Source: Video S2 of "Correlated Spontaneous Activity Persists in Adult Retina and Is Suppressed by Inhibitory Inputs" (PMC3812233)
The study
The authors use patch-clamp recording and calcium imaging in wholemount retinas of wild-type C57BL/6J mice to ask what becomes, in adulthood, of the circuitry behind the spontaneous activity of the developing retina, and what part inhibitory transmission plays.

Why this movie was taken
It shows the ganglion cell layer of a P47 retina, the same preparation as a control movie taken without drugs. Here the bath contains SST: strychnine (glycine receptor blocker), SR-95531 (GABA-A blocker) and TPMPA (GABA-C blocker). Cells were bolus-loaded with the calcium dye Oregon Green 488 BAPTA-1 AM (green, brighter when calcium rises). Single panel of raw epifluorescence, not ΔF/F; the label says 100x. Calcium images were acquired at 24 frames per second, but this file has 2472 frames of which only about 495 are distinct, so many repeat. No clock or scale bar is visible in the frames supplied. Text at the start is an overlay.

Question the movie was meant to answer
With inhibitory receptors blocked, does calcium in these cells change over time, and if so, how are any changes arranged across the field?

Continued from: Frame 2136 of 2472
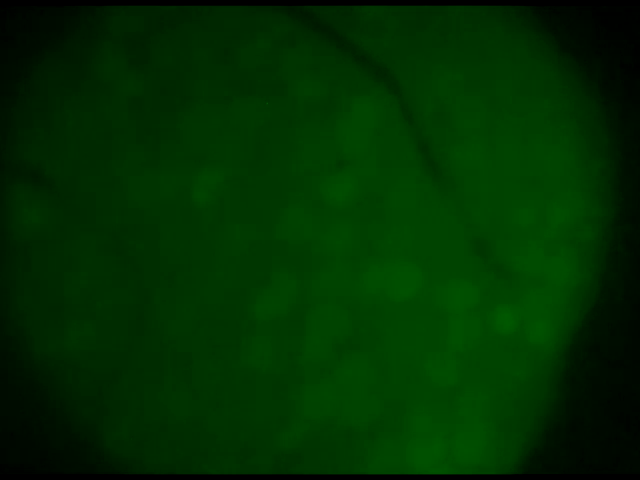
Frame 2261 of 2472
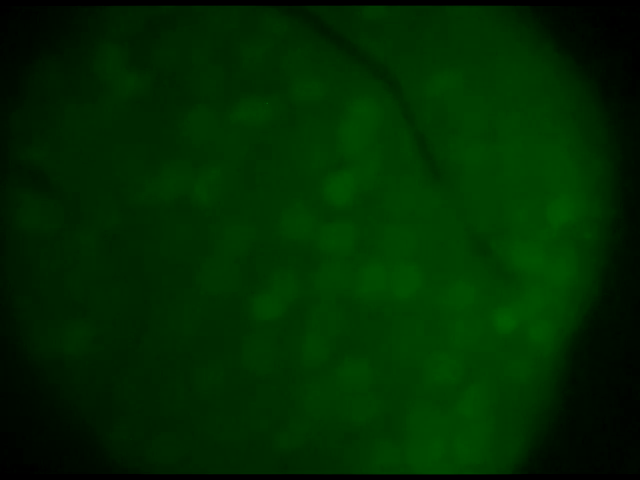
The ninth event finishes crossing the layer and the retina is now clearing calcium, with no tenth burst yet. Just after the last note, Oregon Green BAPTA-1 signal on the far side has made about 70% of its rise while tissue beyond the dark strip has made about a third; the strip side catches up over the next images, roughly one image behind. This is the movie's clearest sequential recruitment, and supports a wave moving towards the strip. Signal then peaks across the layer and falls over many images, fastest at first.

The two ends of this interval make a useful comparison. The diffuse signal now is close to or below its level during the rise, yet far more somata stand out, including cells that had blended into haze above the side-by-side pair and others nearly invisible across the layer. Cell bodies therefore lag the haze, as expected if processes in the inner plexiform layer load and clear first, although the strip's altered sharpness means focus contributes. Blending into haze at onset thus did not mean those cells failed to join.

Clearance again differs between cells: the large soma below the strip's end recedes early, while both elongated-pair cells and both side-by-side cells remain distinct.

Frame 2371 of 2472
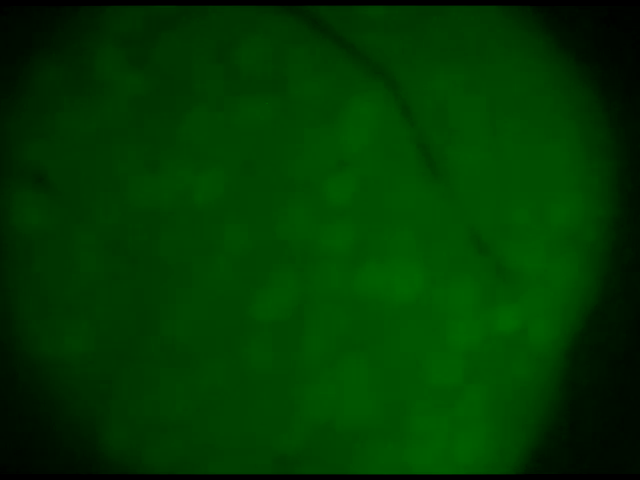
The disinhibited retina has fired a tenth population-wide event, caught on its rise at about three quarters of its height. The ganglion cell layer first finishes clearing the ninth: somata dim slowly, the elongated pair returning to its unequal resting contrast, and the layer then holds a low baseline. Oregon Green BAPTA-1 signal next climbs across the whole field over two or three sampled images. All parts reach half of their rise within a fraction of an image, so unlike the ninth this event shows no clear direction; it may have started outside the field and arrived broadside, or spread too fast to see. The rise is smaller beyond the strip than on the far side.

The rise is again mostly diffuse, which fits processes in the inner plexiform layer loading first. Both elongated-pair cells brighten, as do the side-by-side cells, and a broad patch below the pair appears. It may be a deeper soma or dense dendrites.

This gap falls between the short one after the weak seventh event and the longer one after the eighth. Irregular pacing and changing direction still fit refractoriness combined with variable excitatory drive, but do not identify the trigger.

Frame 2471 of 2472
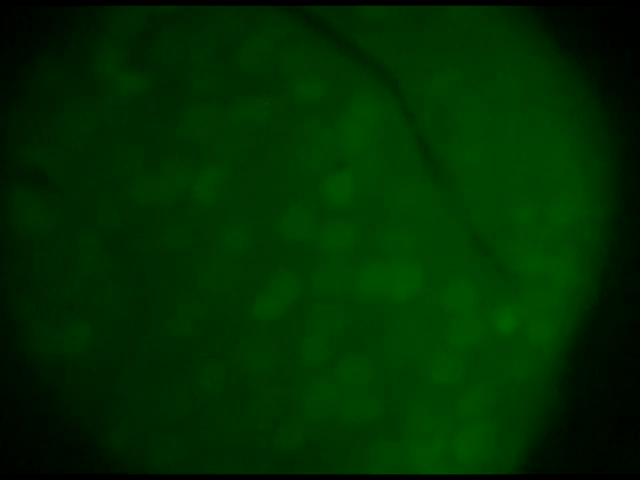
The disinhibited retina clears its tenth event, then fires a weak eleventh before recovery is complete. Oregon Green BAPTA-1 signal stays high just after the last note while somata gain contrast, then falls over many images. Haze next rises by about 13–27%, most along the upper edge of the field and least below the strip's end, and drops again. Somatic contrast is diluted while haze is high and returns as it falls, without a clear further gain, so this is probably a small calcium event carried mainly by processes, not a lamp change.

It follows the start of a full event by only about 80 file frames, as did the small secondary rise after the eighth, which weakens a simple rule of long pauses after large events. Partly refilled bipolar terminals could instead support early but small or local bursts.

Overall, with GABA and glycine receptors blocked, this adult layer shows recurrent, irregular calcium rises shared across the field, with cell-specific recovery. Some rise almost together, others in order across the layer and not always in the same direction, as waves arriving from different places would. Attributing the rhythm to lost inhibition requires the drug-free control.

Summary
The ganglion cell layer contains retinal ganglion cells and displaced amacrine cells, excited by bipolar cell glutamate and normally restrained by GABA and glycine. With those inhibitory receptors blocked, the layer stayed almost quiet until frame 91, then produced ten numbered population-wide calcium events, starting near frames 91, 331, 588, 926, 1186, 1531, 1711, 1841, 2133 and 2363. The seventh was weak (about 20–30% above baseline, against roughly 40–90% over most of the field in large ones), and the fourth recruited the side beyond the dark strip poorly. Weak field-wide rises also came near 1441 and 2446, a local one near 1915, and several of 4–12% between 760 and 900. Without a clock, conversion to seconds is unreliable.

Each large event rose over a few sampled images and decayed over many. Diffuse signal, probably from inner plexiform layer processes, dominated the rise (596, 1846), while somata stood out during recovery (1276). Synchronized glutamate release is a plausible driver; vesicle depletion or calcium-activated potassium currents might end each burst. Neither was tested here.

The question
Largely answered. Calcium does change over time: large rises recur at irregular intervals, with smaller ones between, separated by incomplete or full recovery. Rises are shared across the field, and many individual somata join (1276), but amplitude and clearance differ between cells.

The arrangement is partly resolved. The ninth event crosses the layer as a wave: at 2136 signal is up about 20% on the lower far side but 2–3% beyond the strip, which lags by about one sampled image. Smaller lags suggest spread from near the strip's end in the first and seventh events and from the upper far side in the fifth and sixth. The second, third and tenth rise almost together. Direction therefore varies, with no fixed origin. The 20x movie of this preparation in the same drugs (Video S3) shows fronts sweeping a wider field.

In the drug-free control (Video S1) signal over the imaged field never rose more than about 5% in 20 file frames, against about 67% here. That supports lost inhibition as the cause, although the control is shorter and no washout is shown.

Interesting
Diffuse signal peaks before somatic contrast, by several images in each large event (596 versus 671; 2156 versus 2201). Processes may load and clear calcium faster than cell bodies, or somata may keep spiking. I am fairly confident of the order, less of its source; Müller glial processes, which show calcium transients during developmental waves (PMC4566075), could contribute. Two-photon imaging at both depths, with simultaneous patch recording, would test it.

Cells differ in response. The large soma below the strip's end loses its extra signal sooner than most, and one side-by-side cell gains far more than its partner. The elongated pair, by contrast, gains and clears similarly; one looks as if it fades first because its resting contrast is about half. Confidence is moderate, since focus drifts. Cell-type markers and paired recordings would help.

Intervals vary. The weak events near 1441 and 1711 were followed quickly by large ones and a longer gap followed the eighth, suggesting activity-dependent refractoriness, but small rises soon after the eighth and tenth conflict with a layer-wide refractory period. Confidence is low. Long recordings could test whether event size predicts the next interval, and stimulation at set delays, or gap-junction and potassium-channel blockers, could probe the mechanism.

